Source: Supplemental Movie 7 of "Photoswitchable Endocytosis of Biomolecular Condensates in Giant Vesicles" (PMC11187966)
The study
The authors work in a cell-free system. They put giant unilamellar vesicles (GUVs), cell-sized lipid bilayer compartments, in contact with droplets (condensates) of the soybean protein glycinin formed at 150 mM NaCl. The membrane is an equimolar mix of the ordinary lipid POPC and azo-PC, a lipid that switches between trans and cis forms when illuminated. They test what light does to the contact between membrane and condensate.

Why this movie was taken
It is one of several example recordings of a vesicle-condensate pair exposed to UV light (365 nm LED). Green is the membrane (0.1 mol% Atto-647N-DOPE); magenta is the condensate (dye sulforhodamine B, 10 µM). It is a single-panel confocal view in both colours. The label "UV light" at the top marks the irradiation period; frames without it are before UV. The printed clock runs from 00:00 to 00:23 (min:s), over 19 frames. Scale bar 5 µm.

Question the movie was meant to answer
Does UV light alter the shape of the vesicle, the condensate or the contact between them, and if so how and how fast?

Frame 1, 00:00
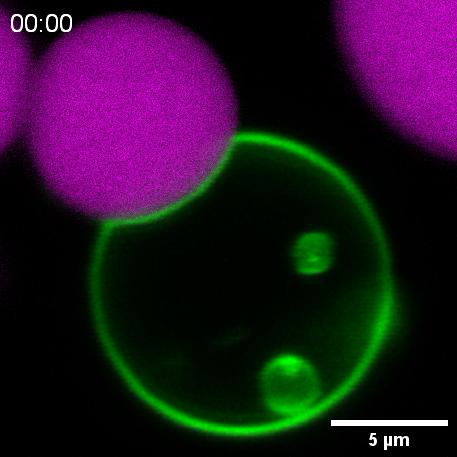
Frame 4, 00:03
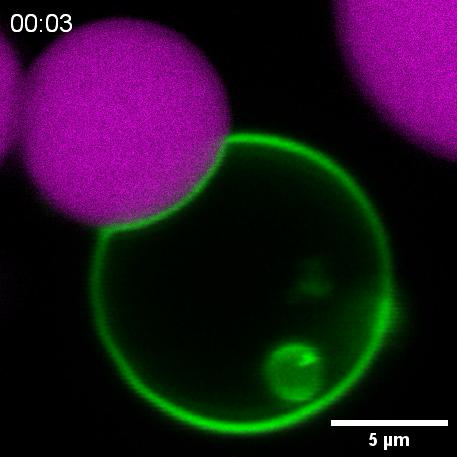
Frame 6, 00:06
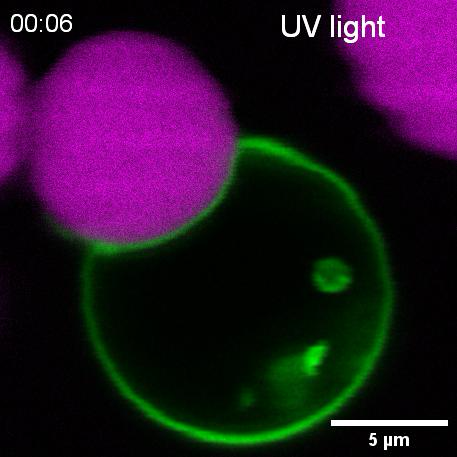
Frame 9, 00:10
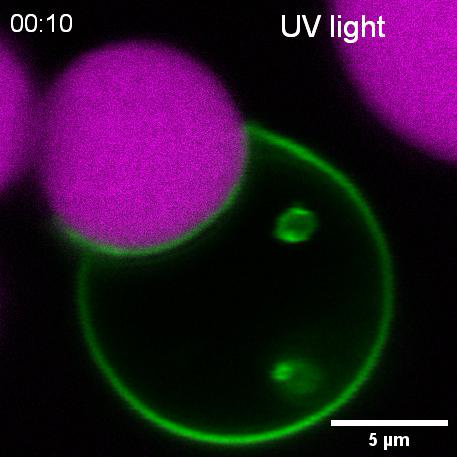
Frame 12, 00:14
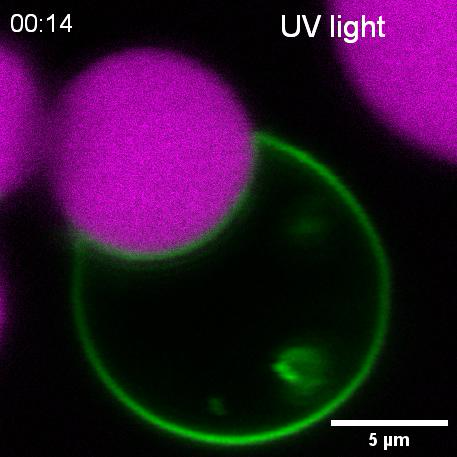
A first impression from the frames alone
Membrane spreads over the condensate in one fast step and then stops while UV stays on. Seen: before UV the contact is a short arc with two sharp kinks. By frame 6 it is longer, and by frames 8-9 it lines almost half of the droplet outline, then stays there to the end. The droplet remains round, so the membrane does the adapting. Established: trans-to-cis azo-PC enlarges the area per lipid and softens the bilayer. Inference: adhesion spends the new area within seconds until tension returns. The stop would then mark either a tension-limited balance or the isomerization steady state, and these have different consequences. If tension limits it, more area would give more engulfment. If adhesion energy itself changes with the isomer, the final contact angles would shift even in a vesicle with plenty of spare area.

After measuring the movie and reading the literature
UV light makes a vesicle wrap a droplet
Within seconds of UV, a light-sensitive vesicle wraps further around a protein droplet and then holds, as the paper already reports; the outline here settles over about 9 s rather than in one step.

Ultraviolet light flips the azobenzene lipid into a bulkier shape, so the vesicle gains membrane. The question was whether the vesicle then spreads over its droplet in one quick step and stops.

What could not be tested comes first. There is no z-stack, graded light dose or deflated vesicle for this pair, so what sets the endpoint stays open, and the azo-free control is the paper's (Fig S6).

The spreading is real. The green-lined part of the droplet outline is about 100 degrees before UV, 132 in frame 6 and 150 from frame 7. Frame 5 is torn mid-scan. All 4 of 4 pairs examined engulf after UV, three measured and S3 by eye; both pairs that received blue light reversed.

'One step, then stop' is too simple. Penetration depth is 0.43 before UV, 0.78 at frame 8, 0.92 at frame 12 and 0.98 at the end. The arc looks finished early because a green tail on the lower left runs beyond the junction until the bare membrane meets it by frames 10-12, probably an oblique edge. The section also drifts: droplet radius shrinks and modelled volume is not conserved, so absolute areas are not trusted.

'The droplet remains round' holds only roughly. Before UV its contact side is flatter than its free side (about 5.3 against 4.4 micrometres), and less so later. Read as a force balance, the membrane-to-droplet tension ratio falls from about 0.23 to 0.1 or less and does not recover. That would contradict the idea that tension returns. But this relief appears in 1 of 3 pairs: S8 shows none, S2 goes the other way, and control arcs scatter widely. I therefore give it little weight. The geometric factor does not fall here, unlike the paper's average, but single sections distort angles.

The paper already holds the main result: rapid growth of the adhesion zone, depth against time with a plateau in 2-9 s, this pair in Fig S3a, an affinity change and area budgets.

I conclude that new membrane area feeds the contact (about 80%, inferred), perhaps helped by higher affinity. The finding is ordinary for this paper; what is left as new is a description of one pair.

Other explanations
1. Rotation or focus shift fakes the longer contact. For: droplet and neighbour shift, section radius falls, volume not conserved, out-of-plane tail; S1 warns of exactly this. Against: 4 of 4 pairs engulf at UV onset, 2 of 2 reverse; S2 p rises 0.07 to 0.8. About 10% as main cause, near certain as a contributor to the numbers.

2. Isomer-dependent adhesion. For: the paper's mean geometric factor, about 0.95 trans to 0.72 cis, n = 5 per condition. Against, in this pair: 0.84-0.86 before, 0.89-0.99 after, no fall. In S2 the post-UV value is 0.88-0.93, but its pre-UV fit hit a limit. Single sections are invalid for angles by the paper's own account. About 50% as contributor, 10% as sole driver.

3. Plateau is the isomerization steady state. Earlier vesicle response time is about 0.5 s (other azo-PC fractions and lamp), shorter than the 9 s here. About 30% as a joint limit.

4. UV alters the protein or dye. Against: FTIR unchanged, POPC control inert. Under 5%.

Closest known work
Nearest: PMC11187966 (opened, source): same event, same pair in S3a, kinetics, area mechanism, affinity change and control. Left as new: only a frame-by-frame description of one pair (two-phase time course, contact flattening), not an established effect.
PMC10203268 (opened in passages): same glycinin system, force triangle and geometric factor, osmotic excess area; no light.
PMC10625111 (opened in passages): azo-PC area gain and sub-second response; no condensates.
PMC9354246 (opened in passages): coacervate engulfment in seconds and its dependence on scaled membrane tension; no light.
PMC9965763 (opened in passages): theory from contact angles to tensions.
PMC6096984 (abstract only): light-driven vesicle area increase and budding.

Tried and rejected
Tension gauge from contact flattening: tested in three pairs. S7 contact radius falls 5.2-5.5 -> 4.3-4.8 um. S8 contact 3.6-3.7 um, equal to the droplet's 3.7, and no fall after. S2 contact 4.3-4.4 against droplet 4.15 before, 4.4-4.6 against 4.0 under UV, i.e. flatter, the opposite. Not general. The short pre-UV contacts in S2 and S8 make their fixed arcs include free surface.
Contact angles in S2 before UV hit a fit limit; S8 output was truncated.
Green-ridge radii in S2 and S8 scatter from 0.3 to 1.8 times droplet radius; the S7 free-side radius failed for frames 1-5 there, so a check is used.
Spherical-cap area budget: modelled volume not conserved.
Bare-membrane departure from a circle as a slackness test: contaminated by the tail and inner vesicles.
Tail as folded double membrane: not separable from an oblique edge.

